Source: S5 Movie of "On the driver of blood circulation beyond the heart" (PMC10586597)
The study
The authors use the vitelline (yolk) vessel network of three-day-old chick embryos, nearly flat on top of the yolk, to study blood movement with the heart beating or stopped, and the effect of infrared energy. The heart is stopped by injecting 10–30 µl of 3 M potassium chloride into it.

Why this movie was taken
It follows the vitelline arteries after the heart is stopped. The vessel network was deformed to expose the vitelline artery. It is white-light colour video through a 6x or 10x objective, with the embryo in an onstage incubator at 37 °C. There is no fluorescent marker; red blood cells act as natural tracers. It is an edited film with a single panel: printed captions give the stage, and the view and playback speed can change between clips. It opens on the living embryo, captioned as having a beating heart; the last clip is stamped 18:18 after euthanization, played at 5x real speed. Many frames are repeats. Scale bar 500 µm in the first and last views.

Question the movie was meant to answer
What happens to the blood and the vessel width in the arteries after the heart stops, and does it differ by place or time?

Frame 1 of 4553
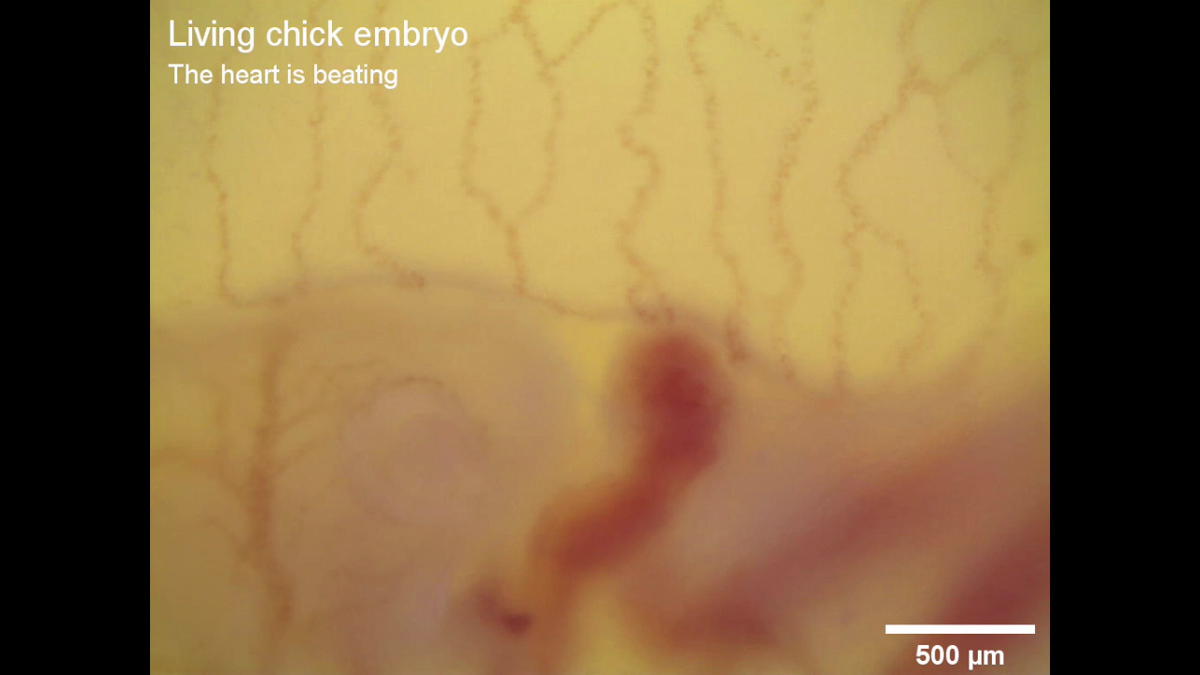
This is a three-day chick embryo with its yolk circulation, a closed loop driven by a heart that is still a looped muscular tube. Normally, each contraction sends blood through the dorsal aortae into the vitelline arteries and across a capillary plexus on the yolk. Vitelline veins then return it to the heart with absorbed nutrients. At this age the vessels are mostly endothelial tubes, with mural cells only beginning to invest the arteries, so their width depends strongly on internal pressure and wall elasticity.

The experiment removes the pump: potassium chloride depolarizes the cardiac muscle and arrests it. Any later blood movement must come from something else, such as stored wall tension, vessel narrowing, residual pressure differences or another driving force, and arterial width helps distinguish these.

For now the embryo is intact and, by its caption, its heart is beating; a single frame cannot show contraction or flow. The thick, curved, blood-filled structure beside the head is probably the heart loop, and the rounded form in the head is probably the developing eye. Slender yolk vessels beyond the embryo look beaded because red cells travel in sparse files, showing that the small vessels are open and perfused with cells. This is the baseline, although the vitelline artery itself is not clearly exposed here.

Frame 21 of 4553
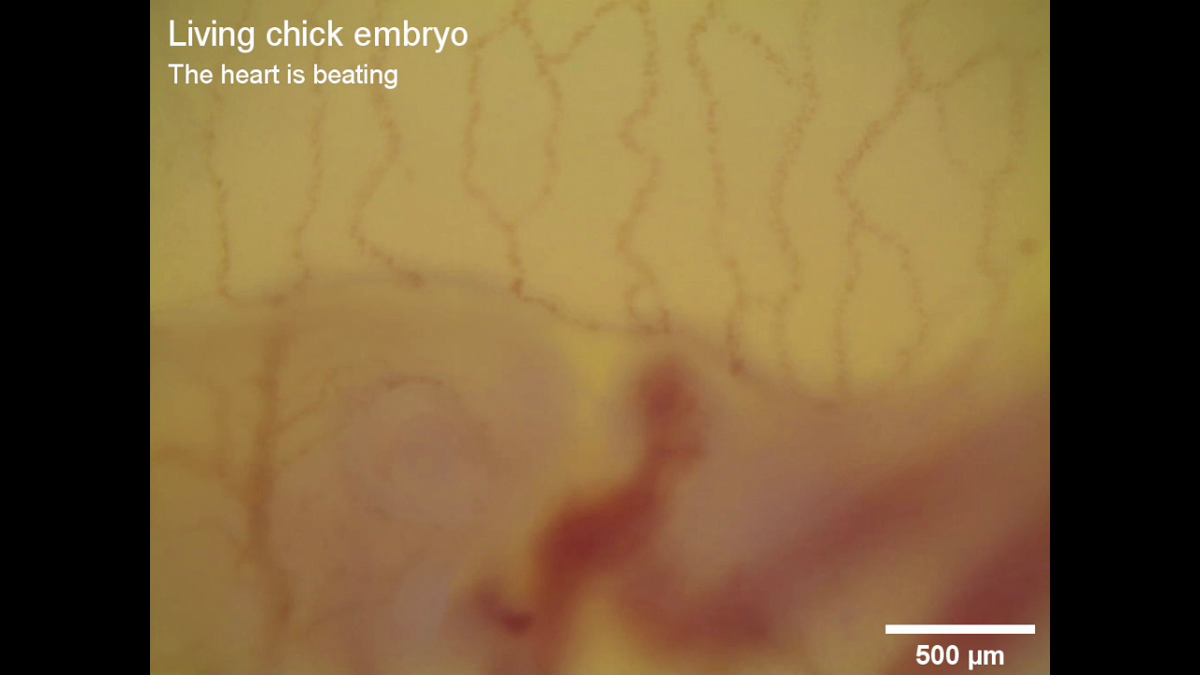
The embryonic heart is pumping, which settles what the first frame could not show. Blood shifts between segments of the looped tube. The bend starts full along with the limb beside the head. That limb then almost empties while the bend stays full, and later it refills as the blood column in the bend shrinks to a thin core inside a paler sleeve. This fits a ventricle ejecting into its outflow tract, although the segment identities and flow direction are my inference.

The pale sleeve is probably myocardium and cardiac jelly. In other chick hearts of this age, that jelly helps a thin contracting wall close the lumen before true valves form. The whole scene also darkens, so the changing outline of the blood column is the safer evidence.

Red cells in the yolk vessels are spaced differently along unchanged paths, consistent with ongoing perfusion, and these vessels show no clear change in width.

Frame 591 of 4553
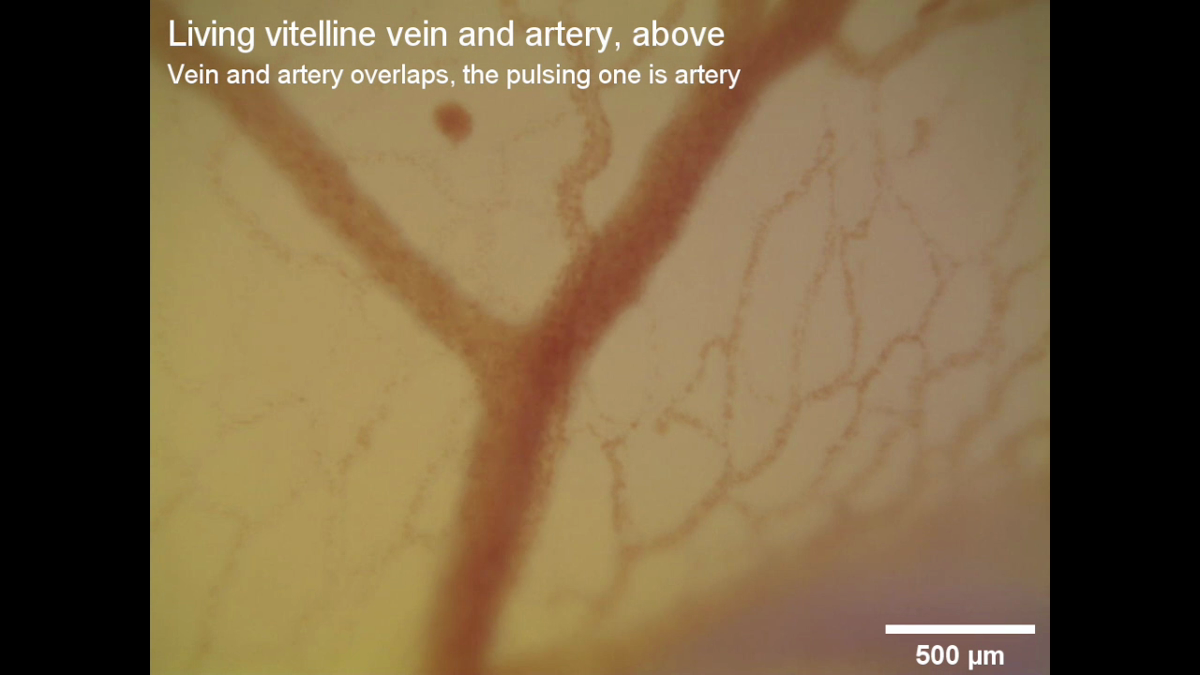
The circulation is still running on the heart, and the view has moved to the two large yolk vessels: the vitelline artery, which carries blood out to the plexus, and the vitelline vein, which brings it back. They lie on top of each other along a shared trunk, where a dense core within a paler margin fits two blood columns adding their haemoglobin absorption. The apparent fork is therefore probably two vessels diverging, not one branching. The darker limb, roughly 200 µm wide, need not be the artery, since darkness also depends on blood depth and red-cell packing.

The caption identifies the artery by its pulse, because ejected blood stretches the arterial wall while the plexus damps the pressure wave before the vein. These widely spaced frames show no width change beyond focus differences, so I cannot assign the limbs. Both are packed with red cells, and the fine mesh beside them is also filled. This is the filled, pressurised state for comparison after arrest.

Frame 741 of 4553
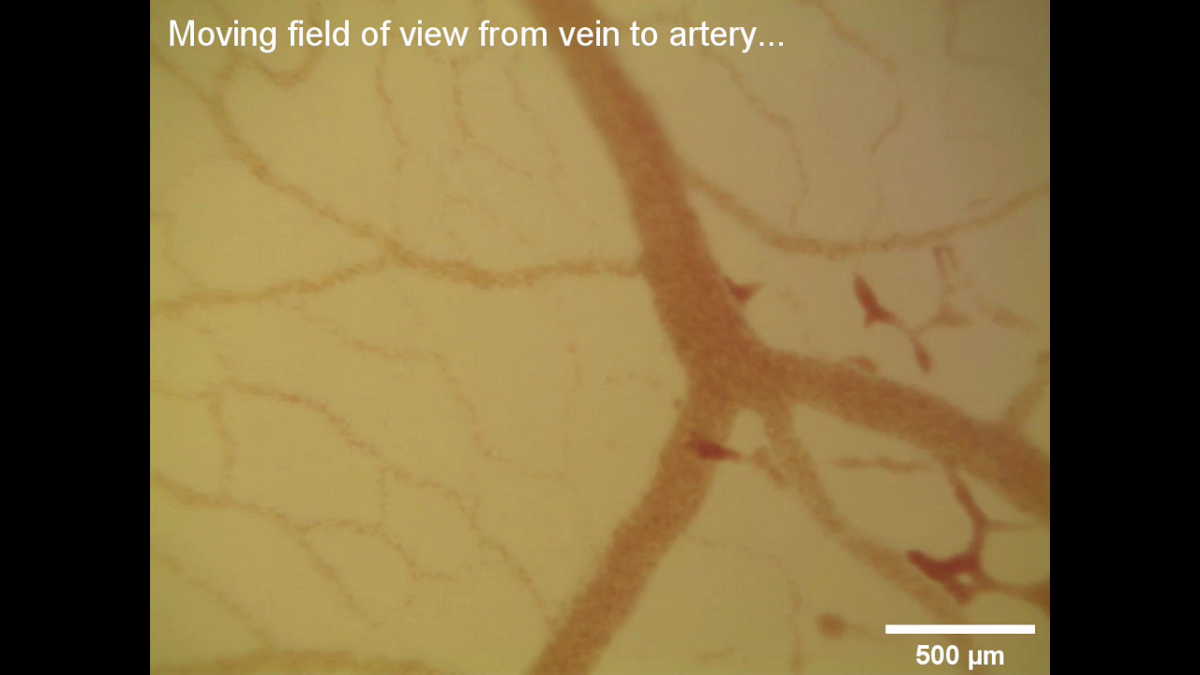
The circulation has not remodelled. The view travels across the embryo's body to another vascular territory, so differences in vessel width or packing here are differences of place, not time. Before the move, the red-cell texture in the paired trunk keeps changing while its width holds, consistent with continuing flow, but no pulse can be resolved.

Beyond the embryo's flank, a roughly 200 µm trunk divides into two large limbs and gives off thinner side vessels. This is probably the vitelline artery, given the caption's stated destination. Its even, grainy filling suggests a mixed suspension of red cells.

Beside the junction, short angular plexus segments are much darker, suggesting densely packed, stalled red cells. In other chick yolk sacs, growing arteries shed small side branches, leaving blind segments that trap cells; that probably explains these, though small clots or residual blood islands could look similar. Since no arrest is captioned yet, local stasis may precede it.

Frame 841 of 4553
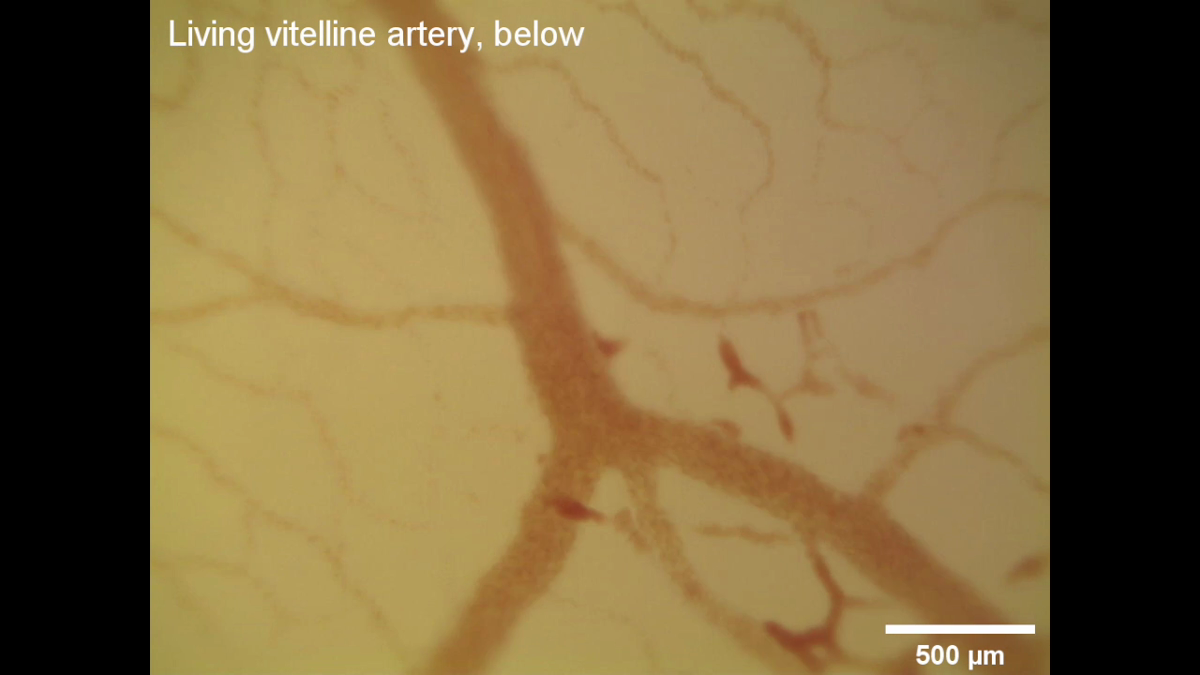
The living artery is carrying blood in pulses, and the caption now confirms that this trunk is the vitelline artery. While the view is nearly still, the red cells in the trunk and its large limbs alternate between a crisp grain and a smoother, streaked texture, yet the dark segments beside the junction stay sharp. Selective blurring like this fits cells surging during ejection and slowing between beats, although the frames are too widely spaced to give a heart rate or flow direction.

The trunk stays about 200 µm wide, without a wall pulse larger than the focus changes. Its distension is therefore small on this scale, so a marked narrowing after arrest should stand out.

The dark segments keep their shape and packing as nearby blood moves, which supports the earlier reading of local stasis. Trapped cells or small clots remain possible. These segments must not later be counted as an effect of cardiac arrest, because they were present beforehand.

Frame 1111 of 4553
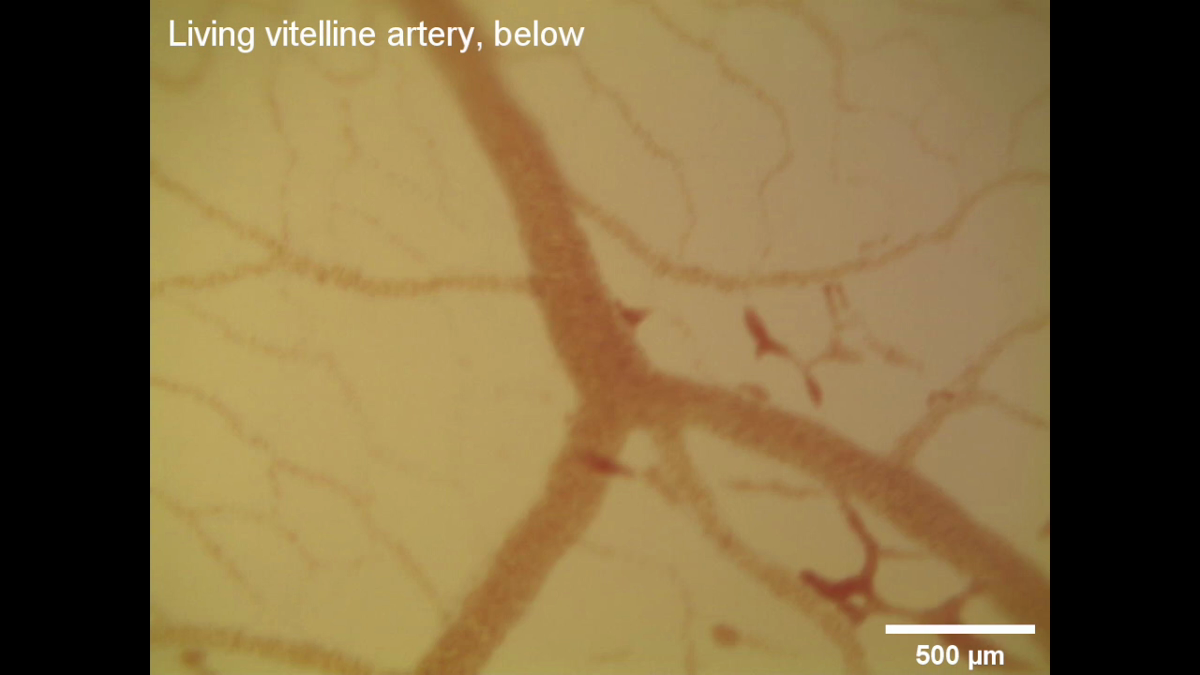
The artery remains in its living, perfused state, with no narrowing or redistribution of blood. Red cells in the trunk and its limbs change from a distinct grain to a smoother, partly streaked pattern and back, while the dark stalled segments keep their outlines. This continues to fit pulsatile flow past trapped blood. In the last frame the stalled segments soften too as the view shifts, so that smoothing cannot be read as a surge.

The trunk holds at about 200 µm, so any distension with each beat is below what these frames resolve. The thin side branches stay open but paler and grainier than the trunk. Their shallower blood column explains part of this. Plasma skimming, in which side branches draw cell-poor plasma from near the parent wall, probably adds to it, as in other microcirculations.

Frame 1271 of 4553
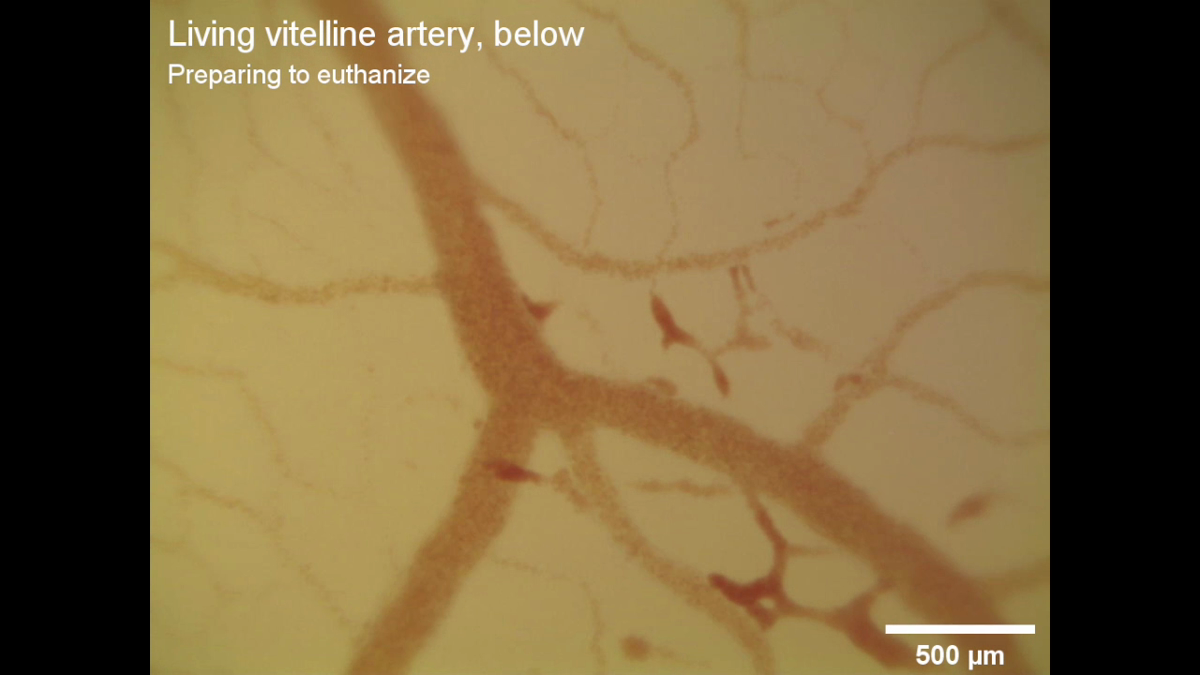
The artery is still alive and perfused. The view follows its limbs downstream and then returns to the first junction, so the differences along the way belong to place. The limbs taper as they give off branches, from about 200 µm at the trunk to roughly 100 µm or less farther out. Each split divides the flow, and the narrower vessels supply most of the resistance. In the finest ones red cells run as separate, changing dots, so perfusion reaches the plexus.

Dense, stalled segments also flank other forks, some ending blindly or enclosing small meshes. This supports regression of side connections around growing arteries, as known in other chick yolk sacs, more than one local clot, although trapped clots remain possible.

Back at the first junction, trunk width and stalled segments match the earlier view. The trunk's crisp grain could be slower flow between beats or better focus, so it is not evidence of arrest: the caption says euthanasia is only being prepared.

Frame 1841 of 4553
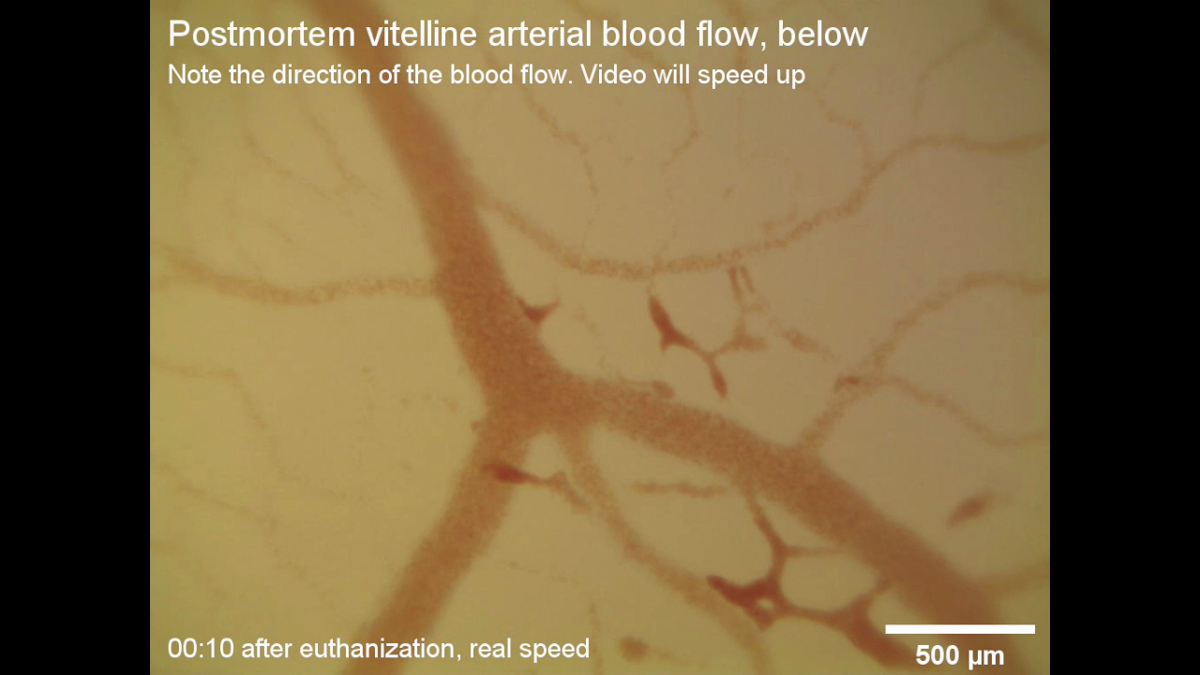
The heart has now been stopped, by caption, but the artery's blood keeps moving, and not all in one direction. In the limb opposite the stalled mesh, red cells already run backwards, toward the junction, slowing from about 80 to 45 µm/s over the first 10 s. The thin branch between the limbs also feeds the junction. In the limb beside the mesh, cells still run outward, steadily at about 40 µm/s, and the small branch leaving the trunk on that side carries them outward too. The trunk itself drifts toward the heart, slowing from about 45 to 12 µm/s. One limb is therefore supplying the trunk, the other limb and side branches.

The artery has not collapsed: the trunk stays near 180–190 µm and the limbs near 160 µm. In other circulations, stretched arterial walls recoil after arrest and blood runs off until pressures equalise. Unequal pressures among branches could give this branch-to-branch exchange, but recoil too small to see and another driving force remain possible.

The finest vessels pale and break up slightly. Where their parent side branches can be followed, cells still move outward, so their files are probably washing onward with fewer cells entering behind them.

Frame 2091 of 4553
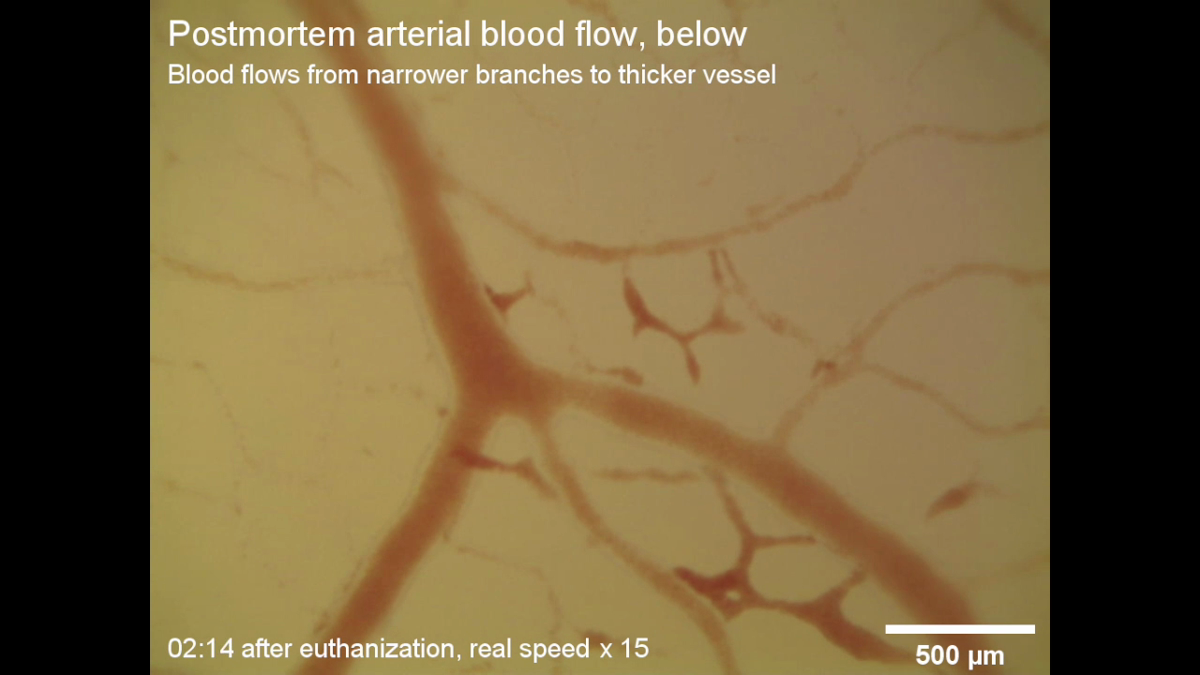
The artery is now narrowing while its red cells concentrate. The blood column holds until about 30 s, is already near 150 µm in the trunk at 1 min and reaches roughly 130 µm by 2:14, from about 185 µm; the limbs slim from about 160 to 115 µm. The stalled segments keep their spacing, so this is not a change of magnification. Recoil after pressure loss is likely, but its slowness also allows active constriction, perhaps from potassium or hypoxia. A faint line outside the column may be the wall, so a cell-free plasma layer could account for part of the narrowing.

The column darkens as it thins, most strongly in the limb opposite the stalled mesh, so its red cells must be more packed. Blood in that limb still drifts toward the junction and blood in the trunk toward the heart, now only about 3–5 µm/s. This fits the captioned flow from branches into the thicker vessel. The caption does not hold everywhere: the limb beside the mesh still carries cells outward, slowing to about 3 µm/s, and so does the small branch leaving the trunk on that side. The side branch on the trunk's other side nearly empties after about 1:40; its direction is unresolved here.

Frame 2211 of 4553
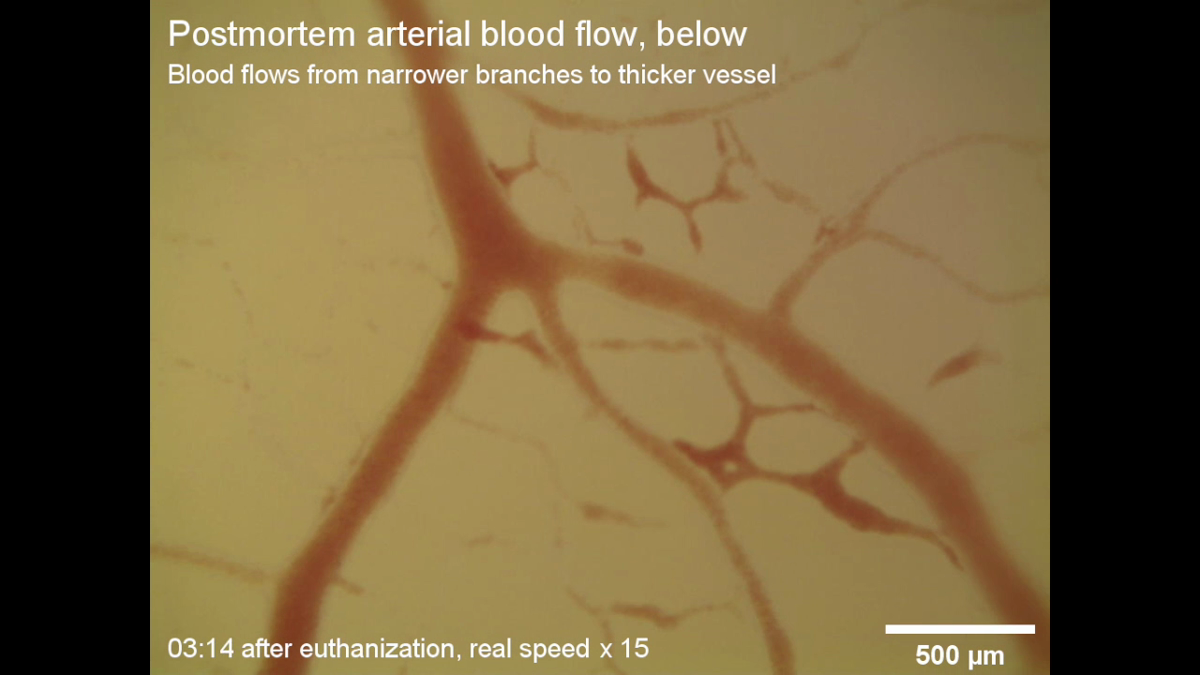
The arterial network is still redistributing its blood without a heartbeat, but more slowly and unevenly. Between about 2 and 3 min after arrest the trunk's blood column slims only slightly, from about 130 to 123 µm, while the trunk and junction become denser. The start of the limb beside the stalled mesh is paler and thinner than the stretch just beyond it. This could be stronger local constriction or a stretch short of red cells; cells in this limb still creep outward at about 2 µm/s, which would tend to leave its start depleted.

The small branch leaving the trunk on the mesh side has now reversed: its cells, moving outward until about 2 min, drift back toward the trunk at about 2–3 µm/s. The captioned drainage into the thicker vessel has therefore spread to a branch that first resisted it. The branch on the trunk's other side is almost invisible.

A faint line persists outside the trunk's blood column. If it is the vessel wall, a cell-poor plasma layer lies inside it, and the column's width understates the lumen. If it is surrounding tissue left behind as the wall moved in, the lumen itself has shrunk. The movement of the junction at the end is only a shift of view.

